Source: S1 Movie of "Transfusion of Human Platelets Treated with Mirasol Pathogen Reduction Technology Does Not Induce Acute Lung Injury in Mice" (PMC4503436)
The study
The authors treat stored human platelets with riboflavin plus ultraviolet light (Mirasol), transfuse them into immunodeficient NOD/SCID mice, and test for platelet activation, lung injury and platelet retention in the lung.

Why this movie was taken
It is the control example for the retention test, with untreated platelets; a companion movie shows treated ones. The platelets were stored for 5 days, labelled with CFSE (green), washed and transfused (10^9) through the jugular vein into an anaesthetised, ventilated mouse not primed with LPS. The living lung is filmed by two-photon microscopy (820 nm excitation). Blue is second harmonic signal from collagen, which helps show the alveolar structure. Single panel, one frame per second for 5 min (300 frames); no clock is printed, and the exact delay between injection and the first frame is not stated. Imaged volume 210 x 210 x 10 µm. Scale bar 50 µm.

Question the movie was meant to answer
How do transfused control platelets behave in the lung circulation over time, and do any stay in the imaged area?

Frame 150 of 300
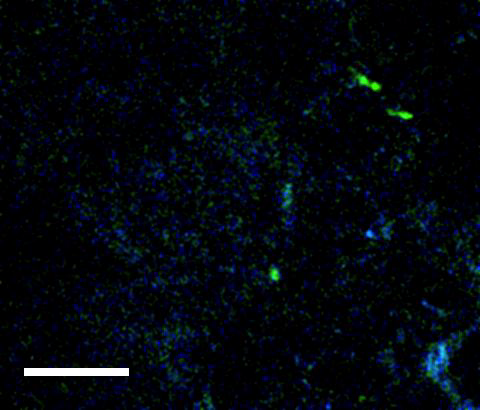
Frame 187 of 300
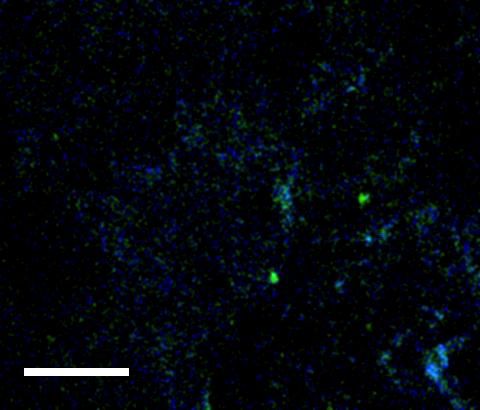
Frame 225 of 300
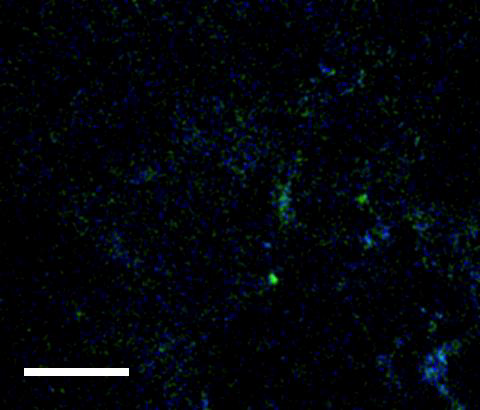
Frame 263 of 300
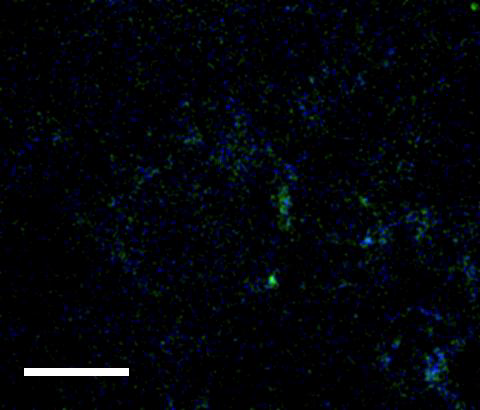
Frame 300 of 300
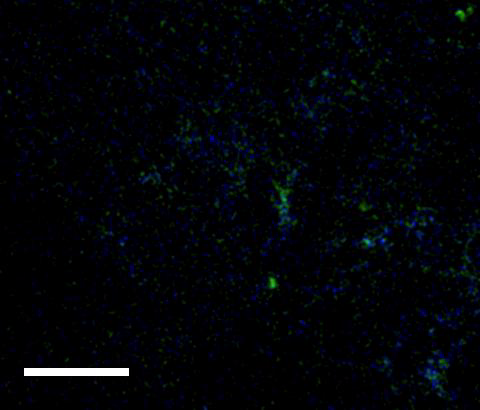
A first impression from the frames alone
Labelled platelet traffic almost vanishes, although a 10^9 dose should leave many labelled platelets circulating. Seen: 20-30 CFSE-labelled spots at the peak, but after about 150 s most sampled frames hold none or one besides the fixed sites. Inference: 10^9 platelets mixed into about 2 ml of mouse blood would give roughly 5x10^8 per ml. If 10-20% of the imaged 4.4x10^5 cubic µm is blood, about 20-40 labelled platelets should be in view at any instant. These are assumed values, but the gap is large. Platelets may have been cleared quickly by liver or spleen, held upstream, delivered incompletely, or blurred below detection when flowing freely. If few still circulate, late emptiness says little about weak adhesion in the lung, because few platelets are left to be retained.

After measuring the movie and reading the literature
Late emptiness in lung movie coincides with drift
Labelled platelets become rare in this one lung movie, but the view also loses its original tissue plane, so the late emptiness cannot show whether the transfused platelets have left the blood.

What decides the question was not measured: there are no blood or organ counts, no vessel label, and one control movie. These movies therefore cannot tell whether the transfused platelets left the circulation.

The lung is the first capillary bed that platelets injected into the jugular vein meet. The control movie shows the expected wave: almost nothing for ten seconds, then about 18 bright spots per frame, then a decline. The first reader noted near-emptiness after 150 s and calculated that 20-40 platelets should still be in view.

The emptiness is real in the pixels. After frame 153, 105 of 147 frames hold no bright spot besides fixed sites. New arrivals fall from 149 tracks in frames 11-30 to 34 in the last 147 frames; the fold-change depends on threshold, from 17 to about 70.

The tissue, however, does not stay the same. The collagen pattern holds for about a minute (correlation 0.93), then falls to 0.03, and sideways realignment recovers little. Alveolar walls give way to a fibrous sheet, and two stationary spots change brightness in opposite directions. The left half, source of 75 of 211 early arrivals, yields 1 of 34 late ones. I infer drift in depth, toward tissue with fewer capillaries.

Drift is not the whole story. Arrivals fell 3.6-fold before the plane was lost. In the companion movie, with stable focus, they fall about five-fold, yet 77 of 147 late frames still hold two or more moving spots. So a decline repeats in 1 of 1 other movie, near-vanishing in none. From 31-60 s onward the control falls about twice as much as the companion; that rough excess could be drift, but the mouse, treatment and gain also differ.

Do platelets leave the blood? Evidence for: both movies decline, and diffuse green in the companion's septa leaves room for few unseen platelets, if frames are linear averages, which is not stated. Evidence against: at the same dose in SCID mice, untreated human platelets were as abundant at 20 min as at 5 min, half-life about 6 h (PMC3815158). Loss before 5 min is not covered, and NSG mice show platelet rebound at 2-4 h (PMC7394438). I give early removal or sequestration about 20%.

The paper reports and plots the decline: most platelets exit, 20-40% remain at 10 min. Its Fig 5C is this emptied late view. I found no mention of drift or blood counts. The reader's caution about late retention is fair, but changing tissue is an additional reason that was missed. What remains is a caution about one example movie, not new platelet biology.

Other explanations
Rapid removal or reversible sequestration outside the lung in the first minutes (about 20%, may coexist). For: the pre-drift fall in S1, the fall in stable S2, S2's diffuse bound; rebound of human platelets at 2-4 h in NSG mice and of UVC-treated platelets at 2 h makes early sequestration plausible. Against: the 5-20 min plateau of control platelets, though loss before 5 min is hidden by its normalisation. Untested here.
Incomplete delivery or held upstream (about 5-10%): untested; injection time and rate are not given.
Bleaching or loss of sensitivity (under 5% as main cause): a fixed spot gives 10,480-12,010 units in frames 154-300, more than earlier.
Free-flow blur alone: likely contributes to the gap from the calculation, but does not explain a decline over time unless flow also changed.
Noise or duplicated frames: do not explain it.

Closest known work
Nearest: PMC4503436, the source (opened). It reports and plots the decline; it does not test circulating numbers or focus. What is left beyond it is a caution that this example movie loses its tissue plane, not new biology.
PMC3815158 (opened, passages): same dose in SCID mice, blood sampled from 5 min; control platelets persist, half-life about 6 h. Differs in strain, 1-2 day storage, no CFSE, values relative to 5 min.
PMC7394438 (opened, passages): human cells in NSG mice; human red cells fall by 5 min, platelets rebound at 2-4 h. No lung imaging.
PMC8112650 (opened, part): human platelet recovery in SCID mice from 4 min, 14-day cold or thermocycled storage.
PMC3446987 (opened, passages): UVB-treated human platelets accumulate in LPS-primed but not healthy SCID lungs.
PMC5453573: search result only. PMC3429310: tried, not available.

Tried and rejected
Duplicated frames: none. Whole-field diffuse green/blue ratio in S1 as a measure of flowing platelets: rejected, tissue composition changes with drift. Lateral drift alone: rejected, shifts do not recover the pattern. Bleaching: rejected by the brightening fixed spot. S2 septal diffuse signal as proof of few platelets in blood: not conclusive, projection and averaging are unknown and brightness steps. A single fold-change for S1: rejected, it ranges from 17 to about 70 with threshold. Drift as the sole cause: rejected, because S1 falls before drift and S2 falls without it.

